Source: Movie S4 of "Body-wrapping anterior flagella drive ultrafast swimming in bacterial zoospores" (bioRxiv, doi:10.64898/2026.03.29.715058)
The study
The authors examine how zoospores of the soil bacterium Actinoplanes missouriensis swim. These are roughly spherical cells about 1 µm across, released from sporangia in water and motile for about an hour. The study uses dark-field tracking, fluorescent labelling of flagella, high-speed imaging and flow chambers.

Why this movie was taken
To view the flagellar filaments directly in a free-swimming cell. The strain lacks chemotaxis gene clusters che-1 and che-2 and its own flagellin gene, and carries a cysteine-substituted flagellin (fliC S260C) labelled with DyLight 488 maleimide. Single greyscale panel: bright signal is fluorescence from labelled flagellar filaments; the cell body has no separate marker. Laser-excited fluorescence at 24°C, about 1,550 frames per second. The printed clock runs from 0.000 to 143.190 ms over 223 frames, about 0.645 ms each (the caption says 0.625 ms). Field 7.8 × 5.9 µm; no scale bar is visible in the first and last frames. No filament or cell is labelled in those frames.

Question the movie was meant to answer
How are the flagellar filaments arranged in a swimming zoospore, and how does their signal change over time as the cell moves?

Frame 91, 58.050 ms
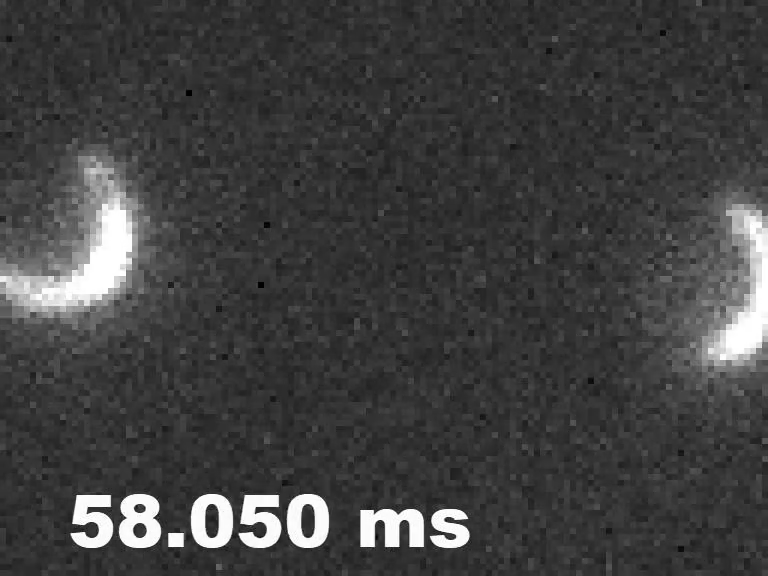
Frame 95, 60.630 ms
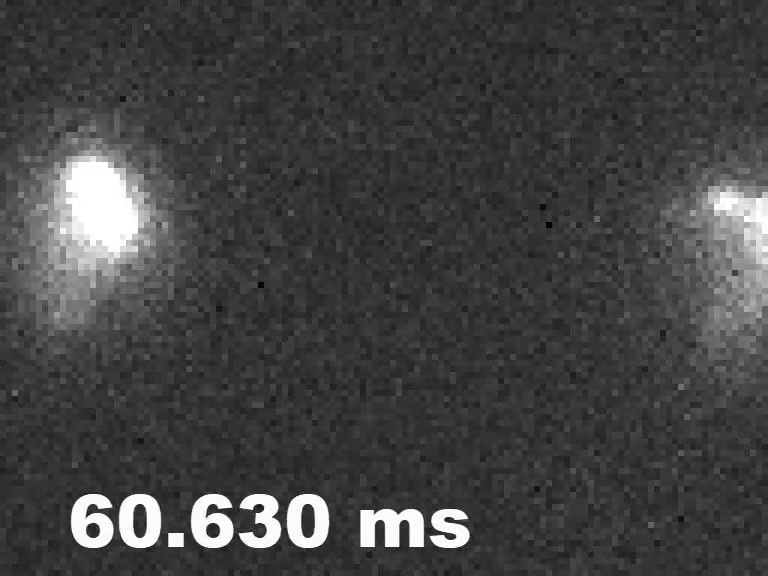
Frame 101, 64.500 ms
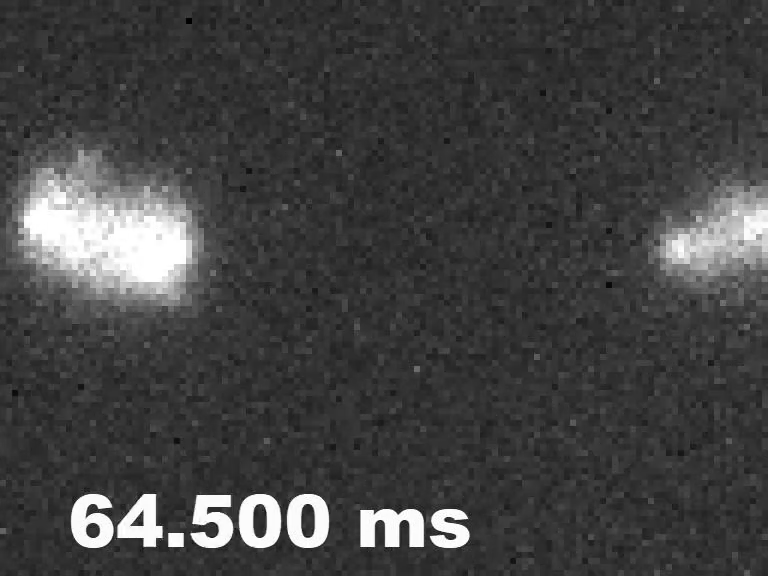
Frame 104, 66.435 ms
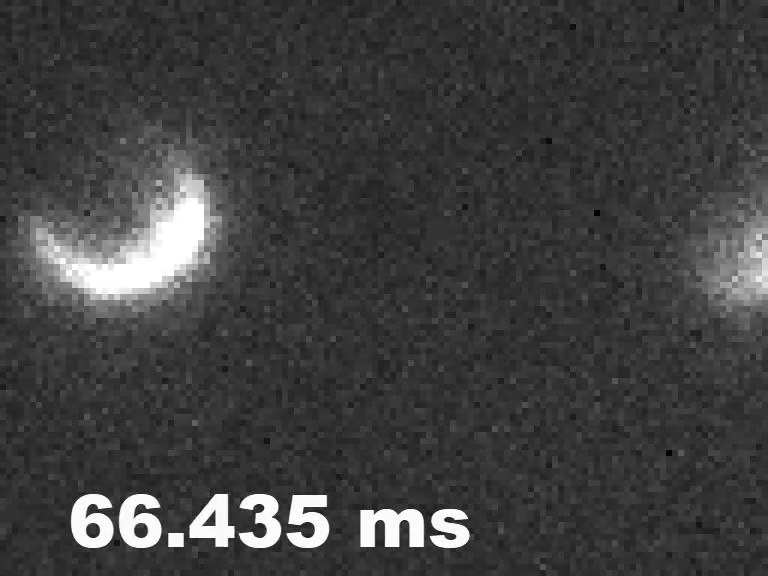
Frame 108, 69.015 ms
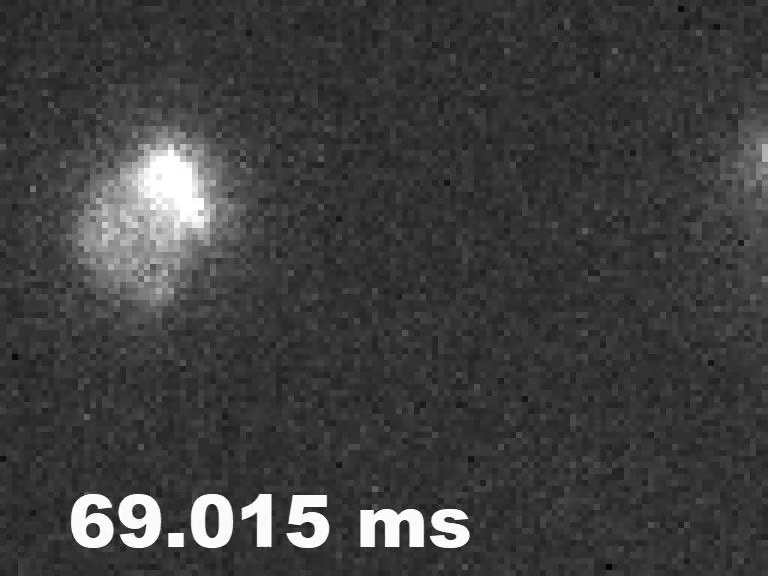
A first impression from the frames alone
The sharp full-arc view migrates slowly from one half-turn to the other. Seen: near 58-66 ms the arc bulging to one side is the crisp full crescent and the opposite half-turn is only a core (60.6, 69.0 ms). The core half-turn then grows through caps (77.4, 85.8 ms) into a crisp full arc (86.4, 94.8, 112.9 ms), while the first half-turn shrinks to a kinked crescent (83.9 ms), a short thick crescent (90.9 ms) and finally haze. Inference: a second, slower motion over roughly 40-50 ms sits on the 110-120 per second cycle. It could be precession of the rotation axis, a steady depth change, or slow rotation between body and filaments. The notes credit only the late weakening to depth; the earlier swap is not explained by simple defocus of the whole cell.

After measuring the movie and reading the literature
Zoospore's spinning flagella bundle appears to tip slowly
In one swimming bacterial zoospore (1 of 2 in the movie), the sharp crescent of its spinning flagella bundle moves over about six turns from one half of each turn to the other, which fits best if the spin axis tips through depth, although no 3D measurement confirms this.

No 3D measurement, second cell or changing-shape model was available to test the mechanism, so what follows rests on one cell.

The flagella of this zoospore form a bundle curved around a small round body. As it spins, it shows a crescent to one side and, half a turn later, to the other. The first reader noticed that the sharp crescent belongs to one half-turn early and to the opposite one later. That is real in the one cell that can be judged, of two in the movie. Lining up successive turns shows a smooth exchange over about six turns (raw frames). Each turn takes 8.2 ms. No frames repeat, but bright parts saturate.

The simplest account is that the cell drifts through the focal plane. I fitted a rigid rotating arc to half of the frames and judged it on the rest. Free depth with a fixed axis improved the match (error 406 to 357), a tilting axis at fixed depth did better (306), and both together best (270). A three-strand bundle gave the same order (340, 279, 245), although the axis-only version used unphysical strands. Simulated fixed-axis movies were correctly read as untilted. Thus depth alone, under a simple blur model, does not reproduce the whole swap.

The centre of total light, which simple blur should not move, circles by +8 px2 per turn at first and falls to about -3, though the negative part overlaps clipping at the edge. Fixed-axis simulations stay near zero.

Several measurements fit less well. The best model leaves error 245 against noise of 42. The fitted axis passes through level near frame 128, but the circulation is still positive until about frame 146 and starts about twice as strong as predicted. Depth follows the tilt only partly (slope 0.62, wrong sign at two of ten sampled times), and in-plane speed does not drop with tilt as it should. In Movie S3, turning as fast as the fitted 22 rad/s is uncommon. A slow change in bundle shape could account for some of this and was not tested.

A tilting axis remains the best reading, at about 0.6. Its cause is untested. The preprint says tracks are slightly helical because the body counter-rotates, and the leading cell's heading turns 50 degrees in 41 ms, so a curved path is plausible. A fast magnetotactic coccus swims on nested helices (PMC7010408). What may be new is the swap itself in a wrapped bundle; the supplement PDF was not opened. TIRF Movie S6 cannot serve as a control.

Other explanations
1) Pure depth sweep of a rigid bundle with a fixed axis: improves the fit (406 to 357) and depth probably does change, but it fits the first and last cycles worst, misses the late sharp up-bulging arc (f162, f176), and predicts no centroid circulation. Gaussian defocus was assumed; a real, asymmetric point-spread function or lensing by the cell body was not modelled. About 0.15 as the sole cause.
2) Slow change of bundle shape, or slip between filaments and body: not tested. It could explain the misfit, the circulation mismatch, or mimic tilt; the leading cell's splayed filaments show rigidity is not guaranteed. About 0.2.
3) Steering by a surface or by the neighbouring cell versus an intrinsic helical path: concerns the cause of a tilt; untested.
4) Rotational Brownian motion as that cause: my estimate (not a tool result) is about 0.2-0.4 rad rms in 60 ms against about 1.2 rad fitted; unlikely alone.
5) Saturation, splicing or stabilisation artefact: no repeated frames, visible in raw frames, simulated saturation creates no circulation. Under 0.05.

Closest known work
Source preprint (opened in passages): same organism and movie; states slightly helical tracks; does not, in those passages, link them to the bundle's orientation.
PMC7010408 (opened in passages), the nearest other paper: magnetotactic coccus MC-1, a fast spherical cell on a double helical path, with bundle spots moving once per 52 ms large-helix period. Same: a slower path motion together with bundle rotation. Differs: two bundles, push-pull, not a wrapped single bundle. Left as possibly new: the slow half-turn swap of a wrapped bundle within one cell, and its reading as tilt.
PMC4686982 and PMC5711944 (not opened, search entries only): precession of single flagella; wrapped bundles in Pseudomonas putida.

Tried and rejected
Depth-only models with linear, quadratic and 6-knot depth and a 3-strand emitter: all worse than models with tilt. Adding in-plane axis drift to depth: little gain (357 to 350).
Handedness from fitted strands: inconsistent slopes, dropped.
Repeat in the leading cell: not a clean test.
S6 as a control: withdrawn, because TIRF cannot show the far half-turn; the planned numeric bulge measure was refused at the call limit.
Movie S3 tracks: median turn rate about 4-5 rad/s, 90th percentile 15 (WT) and 23 (mutant), against about 22 rad/s fitted here. So such fast turning is uncommon in those tracks; this goes against it being the typical path, though tracking errors and slow cells contaminate the numbers.
Movie S8 was viewed but the scale is too coarse; S2 not examined.

